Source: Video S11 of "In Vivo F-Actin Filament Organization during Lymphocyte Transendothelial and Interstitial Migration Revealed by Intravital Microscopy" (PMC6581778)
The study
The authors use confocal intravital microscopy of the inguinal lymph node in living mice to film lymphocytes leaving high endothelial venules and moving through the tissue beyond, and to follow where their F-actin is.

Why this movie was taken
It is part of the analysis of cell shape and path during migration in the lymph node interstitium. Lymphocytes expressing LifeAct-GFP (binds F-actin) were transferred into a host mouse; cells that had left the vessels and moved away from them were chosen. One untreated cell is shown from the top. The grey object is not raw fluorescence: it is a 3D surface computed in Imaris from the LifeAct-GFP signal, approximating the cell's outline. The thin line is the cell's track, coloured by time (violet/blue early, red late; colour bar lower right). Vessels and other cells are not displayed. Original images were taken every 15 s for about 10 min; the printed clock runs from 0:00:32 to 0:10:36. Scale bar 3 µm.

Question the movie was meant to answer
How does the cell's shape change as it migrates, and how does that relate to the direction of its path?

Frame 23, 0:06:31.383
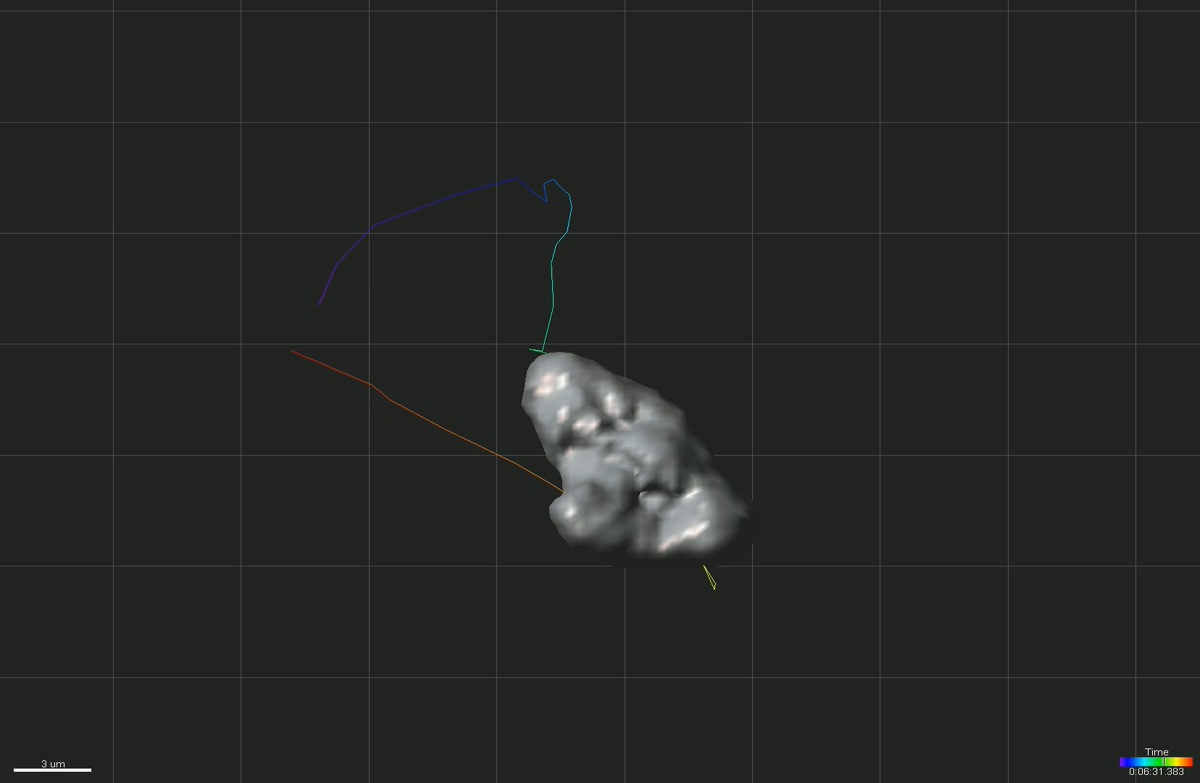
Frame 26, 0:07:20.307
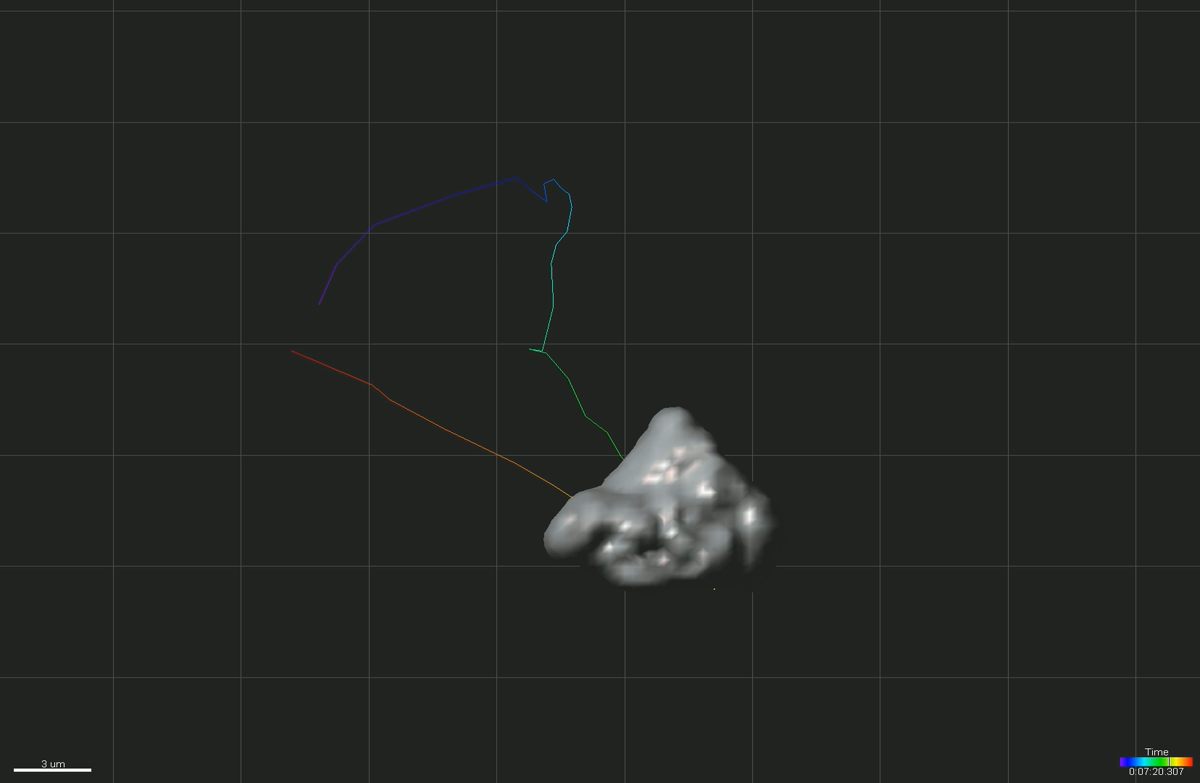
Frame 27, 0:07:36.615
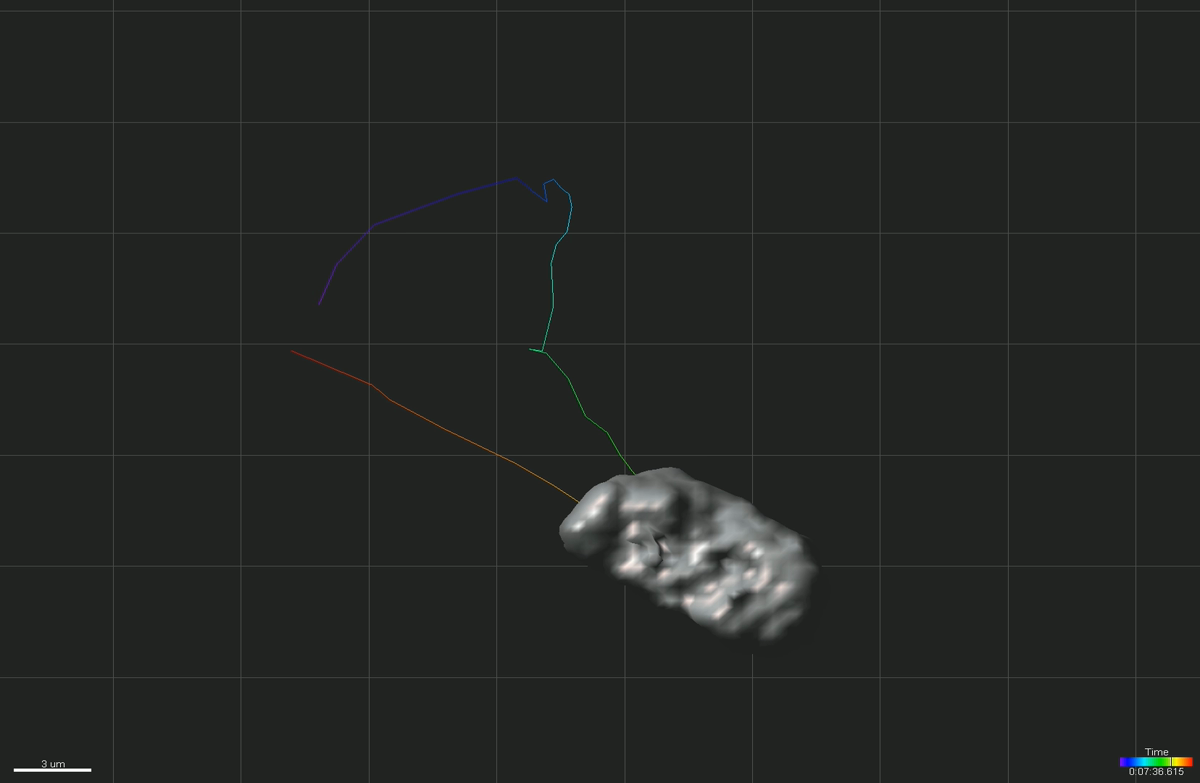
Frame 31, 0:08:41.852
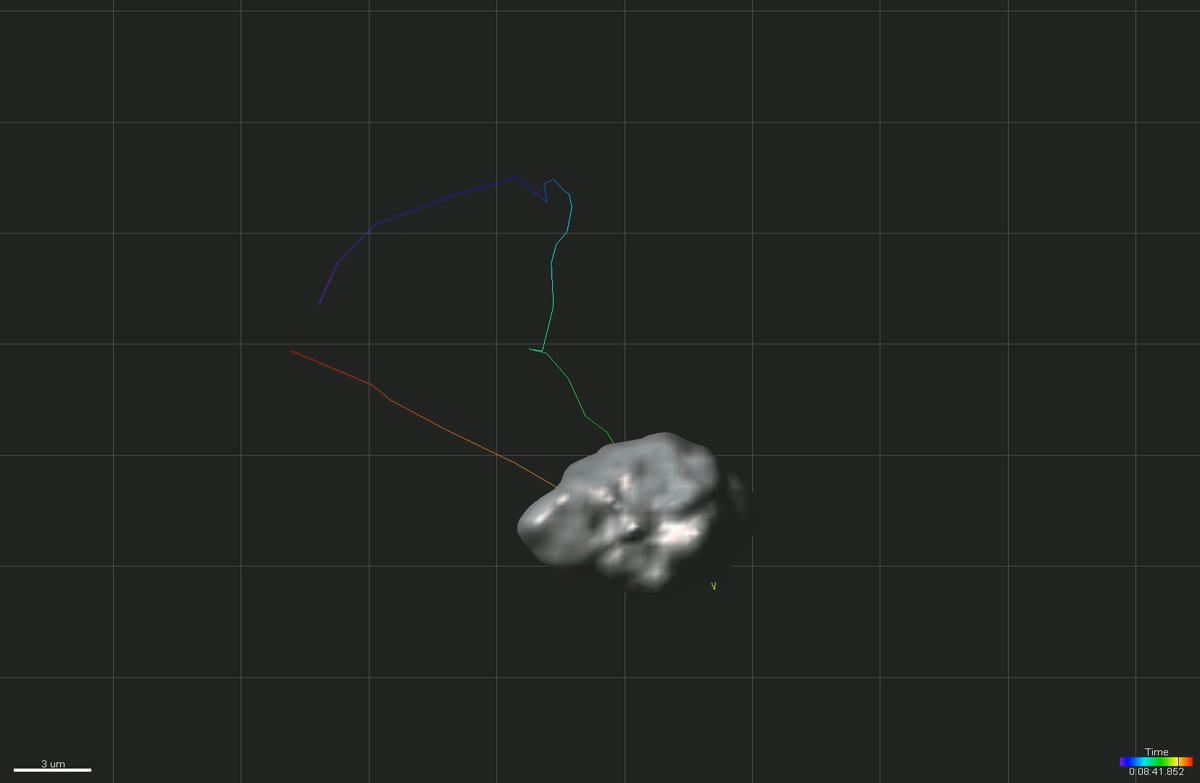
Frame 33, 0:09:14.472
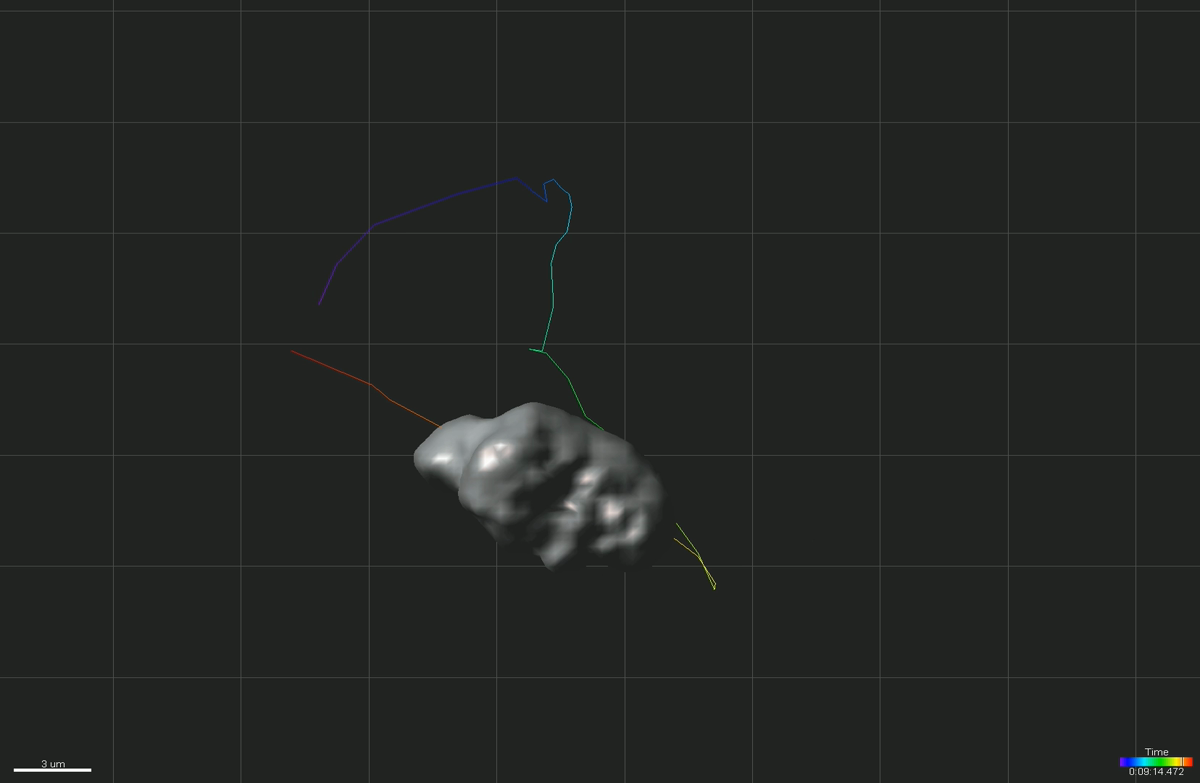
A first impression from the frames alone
The future front is parked at one spot while the cell goes the other way, then withdraws and re-extends along the same route. Seen: the lobe facing the return path appears by 6:31, and its end stays within about 1 µm of one place until 7:36 while the opposite end pushes outward. It then draws in by nearly 2 µm, swells, and by 8:41 pushes out again through the same place to lead the return. The cell therefore seems to go back to a direction it had already sampled. Inference: this could be a held reserve front, lingering front components giving short-term polarity memory, or an open tissue gap that the cell re-enters. The route reuse is more specific than the end swap described in the summary.

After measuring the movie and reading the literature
Cell turns back through a spot it held
In one of seven sharp turns measured in two filmed lymphocytes, a lobe stayed at one spot for about a minute while the cell pushed the other way and later led the cell back past that spot, but chance placement could also give this.

The event is real but single, and the test its meaning depends on did not favour it.

Seen: a lymphocyte moving down and to the right splits its leading end into two prongs (frames 22-24). The prong on the return side parks: for five frames (65 s) its tip stays within 0.7 µm of one point while the centroid moves 4.4 µm. It withdraws 2.2-2.4 µm, then in frame 31 that end pushes out past the old spot, about 0.5 µm to one side, and leads the return. The first reader's description holds, except that the 'flank lobe' is better called half of a split front, which became the tail.

Parking this firm is uncommon: at 0.8 µm over five frames it occurs in 2 of 29 moving windows here and 0 of 69 in the second cell. It is not unique. Four-frame windows or looser limits find more in both cells, and at 0.8 µm no other was followed by a return.

The claim of route re-use needs a chance comparison, so I ran one. Of seven sharp turns in two cells, only this one exits within 0.6 µm of an earlier parked tip. Random directions do as well in 5% of cases, but in 19% when kept within 45° of the real heading; for any earlier tip the figures are 12% and 37%. Since the event was picked for its look, this does not exceed chance. Overlap with area covered in frames 23-29 also falls from 81% in the first step to 22% and 37%. A cell that reverses must turn its tail into a front and cross space just left; that ordinary account is my first choice, about 55%.

The supplement keeps a reserve front possible. Figure S5 shows this same cell: both prongs are actin-rich at 150 s, and the peak mark is in or near the lobe at 150-180 s. The side view gives no sign of a depth swap, though frames 30-31 are not shown. But the mark moves elsewhere at 210 s, and the authors often find the tail brightest. The cause is untested: there is no front marker and no view of the tissue.

The source reports that this cell reverses, that cells round up on turning, and that pseudopods may fail to lead; its Figure S5 displays the lobe without comment in the passages read. The nearest opened work revives losing fronts in neutrophil-like cells with light. What remains new is one unstimulated lymphocyte in vivo.

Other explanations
(1) Reserve front or short-term polarity memory, about 18%. For: Figure S5A shows this cell's raw LifeAct; an F-actin band lines the leading side at 120-135 s, both prongs are dark at 150 s, and the authors' peak mark is in or near the lobe at 150-180 s and in that end of the cell at 195 and 225 s. Against: the mark moves to a different lower lobe at 210 s; the source says the tail often has the highest LifeAct; chance is not excluded. Missing: a front marker.
(2) Open gap or track re-entered, about 13%. For: spot fixed in the laboratory frame. Against: nothing direct. Cannot be tested; tissue is not shown.
(3) Anchor to stroma, about 8%. For: stationary tip. Against: it lets go and withdraws more than 2 µm before returning.
(4) Rendering, drift or projection artefact, about 5%. For: flickering surface, no landmark. Against: raw LifeAct has the same outlines, and X-Z gives no sign of a depth swap (my reading, view side unstated, frames 30-31 not shown).
Remaining about 1%: other.

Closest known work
Nearest: PMC10150694 (opened, passages). Neutrophil-like cells with competing fronts in forked channels; light stimulation makes 27% (continuous) or 37% (late) of losing fronts protrude again, mostly after full retraction. Same: split fronts with actin at both; a loser that revives after retracting. Differs: imposed fork, light stimulus, in vitro. Left as new: one unstimulated in vivo lymphocyte in which the left-behind prong became the tail before leading.
PMC7877599 (opened, passages): about 20 s memory of pseudopod position in Dictyostelium, with similar memory in neutrophils. Same: a new pseudopod at an old position. Differs: position on the cell surface, supports persistence, shorter than the parking here.
PMC10553818 (opened, passages): local Rac inhibition at fronts, an opposite tendency.
PMC8595366 (abstract): strongly polarised rears resist reversal.
PMC7265309 (abstract): dendritic cells retract exploring protrusions.
PMC4747767: not available.

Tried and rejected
Run, and against the special reading: random rotation of the exit path and comparison over seven turns. Run, and mixed: the tolerance sweep keeps the target parking at every setting but adds other parked tips, in both movies, as it loosens. Discarded: a radial-peak tracker that missed the visible target; the extreme point along the return axis, dominated by the old rear in frames 19-25. Depth swap between early lobe and later end: looked for in Figure S5C, not seen. Cannot be run: front polarity marker, surrounding network, drift check, depth for frames 30-31, pixel measurement of LifeAct (panels judged by eye).
Earlier wording that S9 reversals lack a parked lobe is narrowed: none at 0.8 µm over five frames, but a looser one (frames 50-54) follows the reversal.

